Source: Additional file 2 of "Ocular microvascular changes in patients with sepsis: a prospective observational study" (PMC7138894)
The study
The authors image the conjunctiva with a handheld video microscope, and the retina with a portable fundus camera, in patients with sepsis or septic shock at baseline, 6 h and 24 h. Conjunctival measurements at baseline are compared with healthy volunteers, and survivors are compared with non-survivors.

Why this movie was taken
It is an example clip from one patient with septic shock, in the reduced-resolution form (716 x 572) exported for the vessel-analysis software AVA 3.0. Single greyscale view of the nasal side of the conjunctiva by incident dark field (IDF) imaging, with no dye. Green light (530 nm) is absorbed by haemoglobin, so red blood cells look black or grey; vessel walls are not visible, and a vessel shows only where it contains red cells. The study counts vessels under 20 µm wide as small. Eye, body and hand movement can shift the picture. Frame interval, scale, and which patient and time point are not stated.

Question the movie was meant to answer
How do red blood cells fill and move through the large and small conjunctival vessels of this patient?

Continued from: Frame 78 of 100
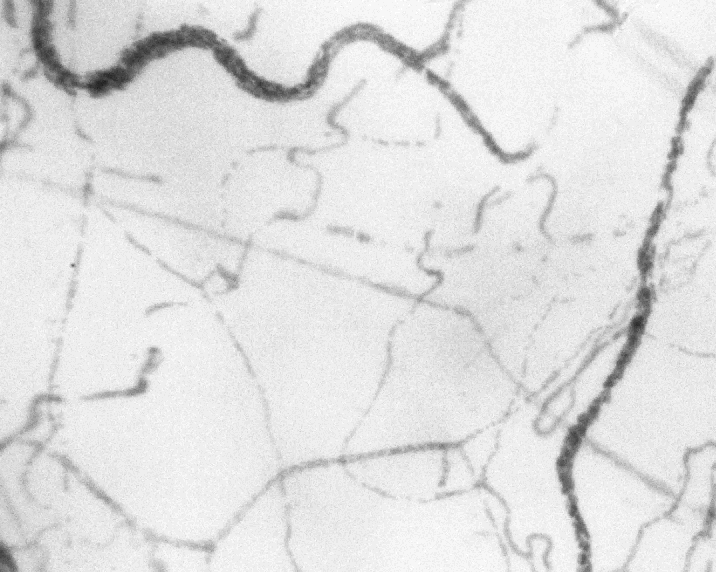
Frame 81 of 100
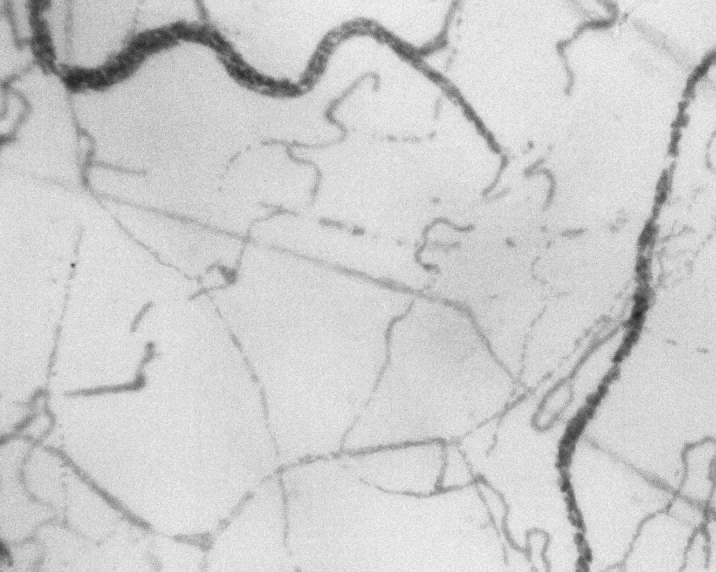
The winding venule's plasma pause is being interrupted, because red cells are arriving again. Its old tail withdraws past the hooked tip while the lower limb's train climbs to meet it; by the end the two columns almost touch. This supports a lapse in cell supply rather than in flow. That limb's third train follows across a short plasma stretch. The third feeder's new front descends from its kink in steady steps, but the train in the climbing capillary barely advances its head around the hook while its tail closes up, so it is probably slower there.

The venules enter another slow phase: the straight venule's clumps fall to roughly half their recent speed, about 16 frames after the last dip. At the left-hand fork, cells meanwhile speed up. A short train clears the bowed loop and a longer one reaches the fork behind it. The oblique capillary regains a thin continuous column near the fork, whereas the left branch has lost its old tail and not yet refilled: uneven sharing, or a delay in entry. A pulse reaching the feeding side before the venules would explain their opposite phases.

The lower trunk's column breaks behind its dense front, while another dense train approaches upstream.

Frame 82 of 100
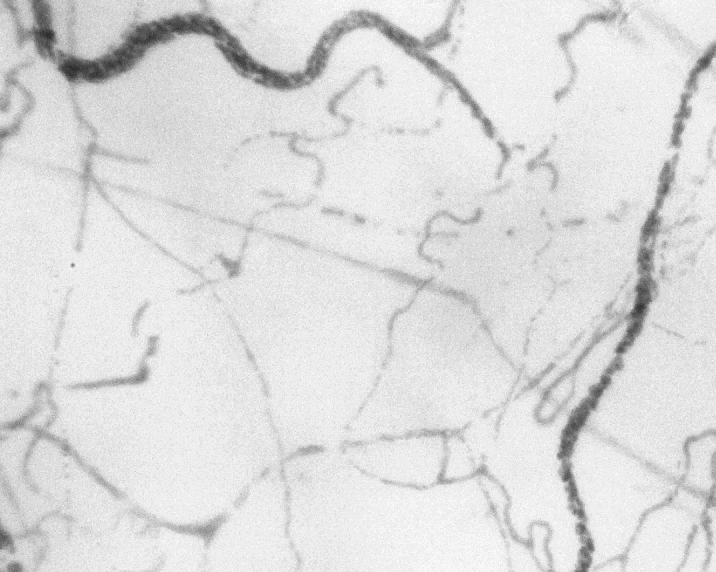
Red cells are entering both outlets of the left-hand fork, so the empty left branch in the last note was waiting for cells, not excluded from supply. A dense train has pushed into the left branch while the old train's tail has cleared about the same distance ahead of it. The plasma stretch between them therefore travels almost unchanged, as expected if plasma and cells move together through an open vessel. The oblique capillary fills at the same time, its thin column becoming continuous to the next junction. This favours delayed entry over a lasting bias at this fork, although equal sharing cannot be judged without cell counts.

The lower trunk also keeps pulsing: its upstream dense train rounds the low bend, while a plasma gap opens behind the cells already nearing the outlets. The straight venule is near its slowest. At the winding venule's tip, the lower limb's short train has joined the column, but plasma follows directly behind it, so the pause is interrupted rather than over.

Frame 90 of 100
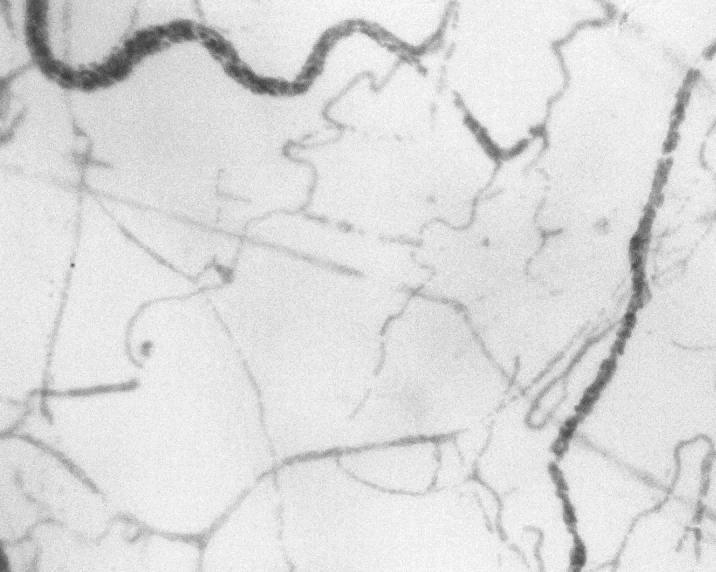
Capillary outflow reaches the winding venule's tip from two feeders almost together, so the tip refills with a dense column. The third feeder's train passes the hooked junction while the lower limb's train climbs across plasma. They meet at the tip four frames after the last note, joined by the hooked limb's short remnant. Their combined front then follows the old column's withdrawing tail, and the plasma stretch between them keeps roughly its length. Synchronised arrivals can therefore deliver cells as well as plasma, passing capillary pulses into the venule.

At the left-hand fork, the left branch's front runs down to where the horizontal segment joins it, while the curved channel's next train only reaches its tight turn as the old one drains.

The lower trunk refills densely to its outlets. In the arteriole, a plasma gap speeds toward the fork with new cells behind, whereas the straight venule's gap drifts far more slowly, though faster again than in its last dip, and a clean new one opens at its lower bend.

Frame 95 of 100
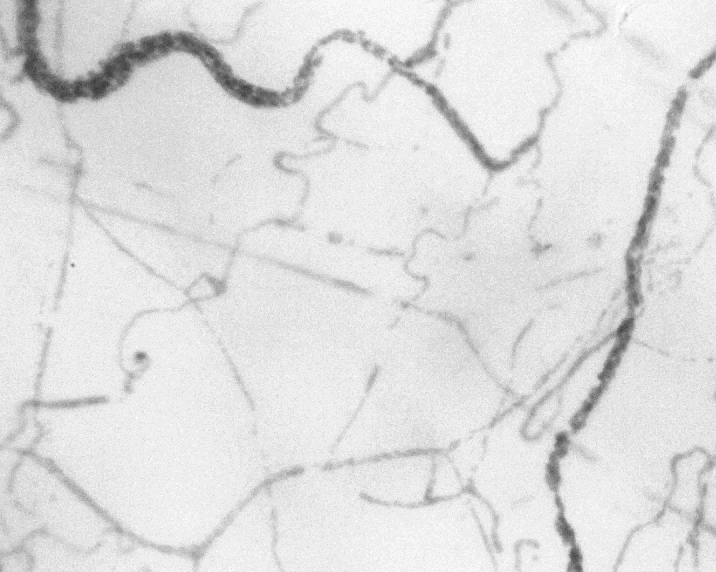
The winding venule's plasma pause ends by merging: the column fed by the third feeder and the lower limb follows the old tail down to the side-branch junction, where it meets a thin stream of cells two to three frames before the end. Just downstream, the venule carries a thinner, granular stream instead of a clean gap. The pause therefore passes on as diluted blood, probably because side-branch cells spread into it, so converging inflow softens pulses without abolishing them.

Behind this, supply is already lapsing. The lower limb's train thins below the tip while another climbs toward the arteriole, and a further front moves along the curved path beneath the lower trunk in nearly equal steps. The arteriole passes a whole train to its fork and shows a gap in nearly the same place five frames later. In its upper branch, long without visible cells, a faint column reappears near frame 93 and moves toward the fork, so flow there has turned back to its first direction.

The straight venule's gap leaves the lower bend slowly, while one downstream moves about twice as far, where tributaries have joined and the column is narrower. Cells also emerge from the left-hand curved channel's tight turn, so that slow path remains open.

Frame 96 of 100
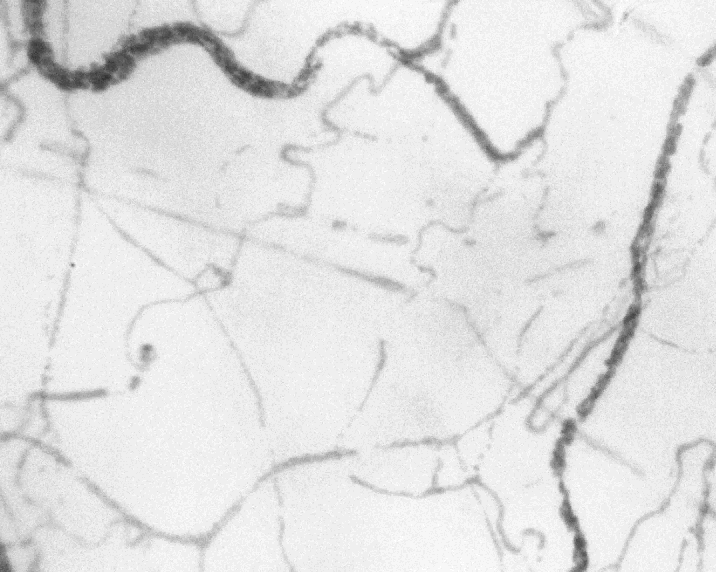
The left-hand and arteriolar forks now pass plasma gaps into outlets that carried cells a frame ago, so supply there is still pulsed while flow continues. At the left-hand fork, the left branch's front runs down and nearly closes its plasma stretch, while the oblique capillary's tail just leaves the fork. Below that capillary's junction, its descending outlet's front also advances.

In the central arteriole, a new front nearly reaches its fork, and the gap ahead has moved into the descending branch. The upper branch's cells come from its far end and move toward the fork, so they are a second inflow rather than a share of the arteriole's blood.

The lower trunk's dense front advances toward the outlets, but the older column's tail ahead moves farther, so their gap widens; a fresh gap appears well upstream. Meanwhile the straight venule's gaps barely move relative to its bends, because the venules are in another slow phase, again about 16 frames after the last. The contrast between fast, pulsed feeders and a slow venule is therefore exaggerated at this moment, but trains in the feeders still favour a supply fluctuation that begins upstream of the capillaries.

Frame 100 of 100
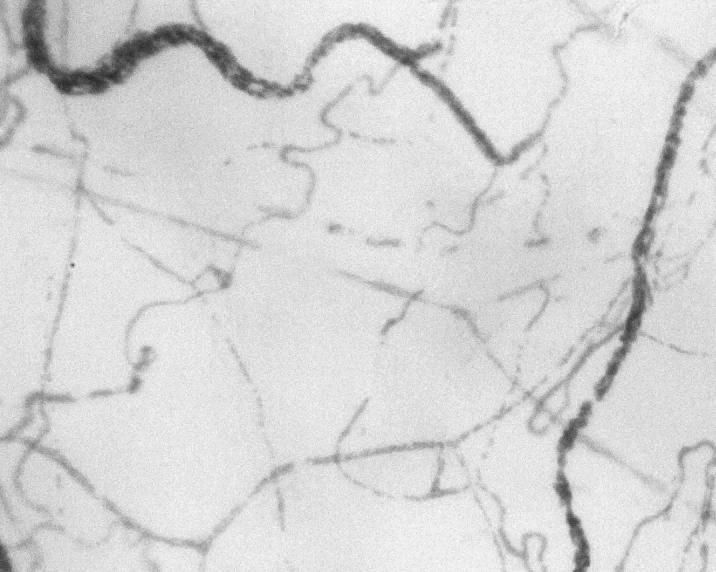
Red-cell supply completes one more pulse. The arteriolar front reaches its fork, fills the descending branch within about three frames and reappears beyond the straight venule; by the end another plasma gap has entered the arteriole. The upper branch's own column keeps approaching the fork at a much slower pace. The lower trunk's dense front advances steadily to its outlets, then feeds the short side branch and the oblique branch toward the straight venule.

Slow paths still move: cells leave the curved channel's tight turn and join the horizontal segment, and the once-stopped dashed vessel keeps creeping. In the winding venule, a dense column pushes the diluted stretch downstream while one tributary thins, again passing on softened pulses. The straight venule's gaps start slowly at the lower bend and speed up as the slow phase ends.

Most vessels followed are therefore open but intermittently supplied, with loose clumps in slow venules, while two neighbours have shown stopped or reversing flow. A beat of about 16 frames changes venular speed but does not by itself set the timing of the cell-poor gaps, so their cause, whether aggregation, upstream sharing or arteriolar tone, remains open. One clip cannot attribute this pattern to sepsis.

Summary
Feeding vessels deliver red cells to the conjunctival capillaries, which drain into venules. Because only haemoglobin gives contrast, plasma-filled stretches vanish even while flow continues. From frame 5, broken capillary columns proved to be moving trains of cells. The small central arteriole and the lower trunk, both probably feeders, pulsed throughout. Flow was not continuous everywhere. A dashed vessel beside the arteriole held its red-cell columns still until about frame 37, then only crept. The arteriole's upper branch carried cells toward the fork until about frame 28, stalled, ran backward (44-53), emptied, and refilled toward the fork from frame 93. In the straight vessel, probably a venule, long clumps and plasma gaps drifted slowly, and their speed dipped about every 16 frames, together with the winding venule. Capillaries converged on that venule; when its feeders lapsed together (76), its tip emptied (78-81), a short train interrupted the pause (82), and merging columns refilled it (86-95), leaving diluted blood downstream.

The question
The movie answers this partly. Most small vessels fill with successive trains separated by plasma; paths that look empty later carry cells again (5, 9, 30, 64-69, 81-82). A few behave differently: one stood still, one reversed, and the capillary climbing to the hooked limb slowed to about a quarter (54-64) before recovering. The wide winding venule stays mostly filled but can receive a plasma pause (76-95), while the straight venule carries slow clumps with clean gaps (22, 30, 69-72). Without frame interval or scale, absolute speed and the under-20 µm class cannot be established. Stopped and intermittent capillaries beside well-perfused ones are reported in sepsis (PMC3224481), but one patient cannot show that sepsis causes this pattern or what it means for survival.

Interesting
1. Stopped and reversing flow sits beside fast flow (1-37, 28-53, 93-100). That it happens is clear; the cause is a guess. A branch between two supplies can stall or reverse when its end pressures nearly match, and constriction or plugging upstream could do the same. Longer recordings with labelled plasma and diameter traces at both ends would separate these.

2. Venular speed rises and falls about every 16 frames, and the left-hand oblique capillary peaks about four frames earlier. This is probably the heartbeat, damped and delayed, but the frame rate is needed to check it against the patient's pulse. Cell-poor gaps in the feeders do not follow this beat, so something else, such as cell sharing upstream, arteriolar tone or aggregation, makes the trains. Recording with an electrocardiogram would test the first point.

3. Venular clumps persist yet fray (22-41), suggesting loose, reversible aggregation under low shear, and converging feeders sometimes lapse or deliver together, so merging softens pulses without abolishing them (76-95). Two of those feeders start from the same curved path under the lower trunk, so shared timing is plausible. Confidence is moderate, since uneven tributary supply could also make gaps. Calibrated wall shear rate with fibrinogen and aggregation measurements, and correlations between feeders over many cycles, would test these ideas.

